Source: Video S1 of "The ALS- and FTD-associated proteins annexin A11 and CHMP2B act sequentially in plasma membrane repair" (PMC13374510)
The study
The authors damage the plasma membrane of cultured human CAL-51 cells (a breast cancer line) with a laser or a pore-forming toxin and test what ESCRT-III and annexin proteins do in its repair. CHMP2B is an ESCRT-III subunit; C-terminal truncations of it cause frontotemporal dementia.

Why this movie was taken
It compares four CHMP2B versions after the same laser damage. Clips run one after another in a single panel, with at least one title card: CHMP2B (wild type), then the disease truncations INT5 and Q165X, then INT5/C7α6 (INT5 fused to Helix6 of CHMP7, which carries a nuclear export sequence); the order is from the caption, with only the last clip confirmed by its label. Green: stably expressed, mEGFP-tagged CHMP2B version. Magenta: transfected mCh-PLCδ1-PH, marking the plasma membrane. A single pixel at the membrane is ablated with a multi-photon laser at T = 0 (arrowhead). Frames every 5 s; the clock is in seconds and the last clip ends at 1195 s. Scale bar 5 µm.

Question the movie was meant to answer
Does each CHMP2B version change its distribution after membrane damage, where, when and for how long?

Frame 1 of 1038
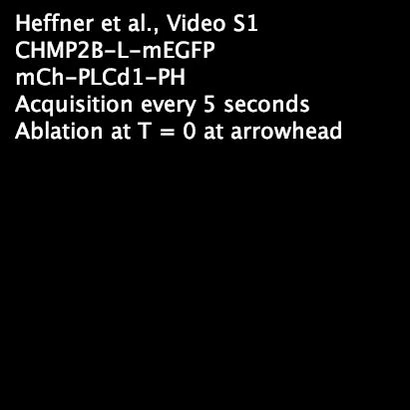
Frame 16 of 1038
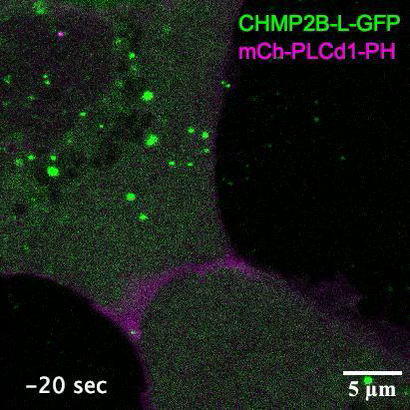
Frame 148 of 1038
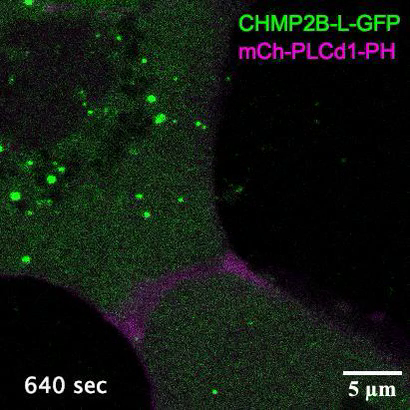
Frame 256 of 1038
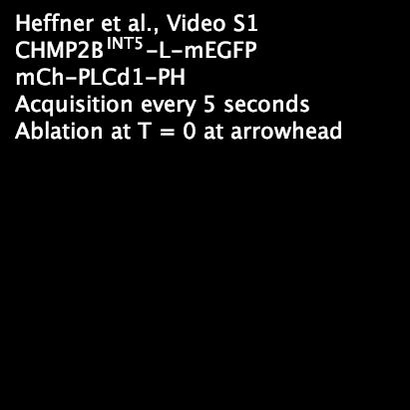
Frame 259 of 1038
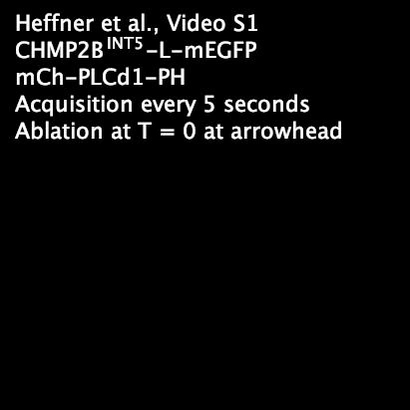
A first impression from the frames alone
Cast-off wild-type CHMP2B stays beside the cell for about 15 minutes and carries no visible PLCδ1-PH. Seen: after the wound focus draws outward, a faint CHMP2B cloud lies just outside the edge at 200 s and is still there at 1080 s. It neither drifts away nor rejoins the cell. No mCh-PLCδ1-PH is evident in it, although the probe marks the nearby edge. Inference: the material is tethered or stuck to the substrate, and is either poor in PI(4,5)P2 or has too little probe to detect. Wild type may therefore lose part of its wound focus by release, not only by VPS4 recycling. Faint spots already lay nearby before injury, so some of the cloud could be older debris.

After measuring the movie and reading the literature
Wound debris stays beside one repaired cell
In one filmed cell, the repair protein CHMP2B appears in a faint patch just outside the cell about two to three minutes after a laser wound and is still there when the clip ends, but, contrary to the first reading, the paper's own separated images show a weak membrane-probe signal in it.

The claim rests on one cell, and its key tests (severance from the cell, membrane identity, lipid content) cannot be run on this movie. Of six wild-type clips viewed, one shows a lasting CHMP2B cloud outside the cell.

When a laser pierces the cell edge, ESCRT-III proteins gather at the wound and, in this paper's model, help pinch off damaged membrane. The first reader saw part of the wild-type CHMP2B focus end up outside, stay there for about 15 minutes and carry no membrane probe.

The first two points hold in this cell. CHMP2B gathers at the ablated point within about 40 s, spikes outward at 80-110 s, throws off a lobe and leaves a diffuse patch from about 150 s. A box over it rises from 0.7 to about 17 grey levels and is still 8 at 1120 s, while a control box stays at zero. The patch shifts about 0.3 um and halves in summed signal. Faint older spots overlap its top, but its diffuse body is new.

The third point fails, on the authors' own panels. The separated mCh-PLCd1-PH images of this cell show a faint cloud at 2, 5, 10 and weakly 20 min, yet nothing at the brighter CHMP2B focus at 30-60 s or at the old debris. This was judged by eye. The movie alone is inconclusive: the cloud's red-blue/green ratio (0.46) exceeds that of most green-only objects (0.19-0.31), but old debris reaches 0.39-0.54. The probe is weak and bleaching, so depletion of PI(4,5)P2 cannot be judged.

The likeliest reading, inferred, is extruded wound membrane lying beside the cell. Against full severance, signal between edge and patch never falls to background, and the paper's electron microscopy at 2 min describes a protrusion still joined by a neck. In Video S5 an outside cloud is marked by ANXA11 instead, with little CHMP2B.

Shedding of wound membrane is the paper's own conclusion, the patch is visible in Fig 1G and S3E, and shedding within 2-15 min of laser injury was filmed with ANXA7 and ALG-2 in 2019 (PMC6491720). Figs 2, 5, 6 and 7 were not opened as images. What remains is a modest caution: in some cells, part of the CHMP2B lost from the wound may be export rather than VPS4 recycling. Focus loss and outside gain are of similar order, but in uncalibrated display units.

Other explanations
1. Still-attached bleb or thin skirt partly in the focal plane (about 28%). FOR: residual signal between edge and cloud; CLEM neck at 2 min; mCherry arc between focus and lobe at 2 min. AGAINST: little movement while the edge retracts, though that retraction is only 2-6 px.
2. Pre-existing debris only (under 3%). FOR: old spots at its top. AGAINST: diffuse body absent before ablation, emerges from the focus.
3. Sub-question, is the red/blue signal only compression or bleed-through (about 15%)? FOR: old debris has the same ratio, 0.39-0.54. AGAINST: separated mCherry panel shows the cloud but not the brighter focus or the old debris (by eye).
4. Sub-question, is the material poor in PI(4,5)P2? Cannot tell: weak, bleaching probe, and cytosolic probe may be carried inside.
5. Sub-question, does VPS4 recycling explain all loss from the focus? Not excluded in amount: signals are uncalibrated, and the other 5 clips show focus loss with no such outside cloud.

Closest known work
Nearest opened besides the source: PMC6491720 (Annexin A7, Sci Rep 2019; passages). Laser-wounded breast cancer cells shed ANXA7/ALG-2-marked membrane, typically within 2-15 min, in 70% of cells with wild-type ANXA7, with intra- and extracellular intensity plotted. Same: shed wound membrane seen live beside the cell. Differs: markers are ANXA7/ALG-2, not CHMP2B or PLCd1-PH.
PMC13374510 (source, opened): same cell shown; shedding is its main claim. Differs: CHMP2B and PH in the cloud not discussed in the parts read.
PMC13486606 (sorcin, PNAS 2026, opened; passages): ANXA11-sorcin-ESCRT-III and damage-induced microvesicle shedding. Differs: no CHMP2B cloud in the passages read.
PMC10200693 (search abstract only): ESCRT structures left behind by cells with membrane patches; no wound.
PMC10176212 (search abstract only): PtdIns(4,5)P2 at C. elegans wounds; no shed material.
LEFT AS NEW: only that some CHMP2B itself stays in the outside patch to the end of the clip, in one cell.

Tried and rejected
Debris-only: rejected by pre-wound subtraction and box traces. Drift: centroid and edge tracked. PH-free cloud: rejected on the separated panels; the movie colour-ratio test was inconclusive because old debris gives the same ratio. Mass balance: tried, indicative only (thresholds, 8-bit display, focus). Pre-wound block of the box trace discarded (contains the arrow). The neighbour used as a bleed control in a check is assumed to lack the mCherry probe. First Q165X spot position missed, redone; one Q165X neighbour region unusable because it contained mCherry signal.
Needed but impossible here: extracellular dye, lipid-independent membrane marker, bleaching of the cloud to test continuity, EM of this site, raw 16-bit channels.

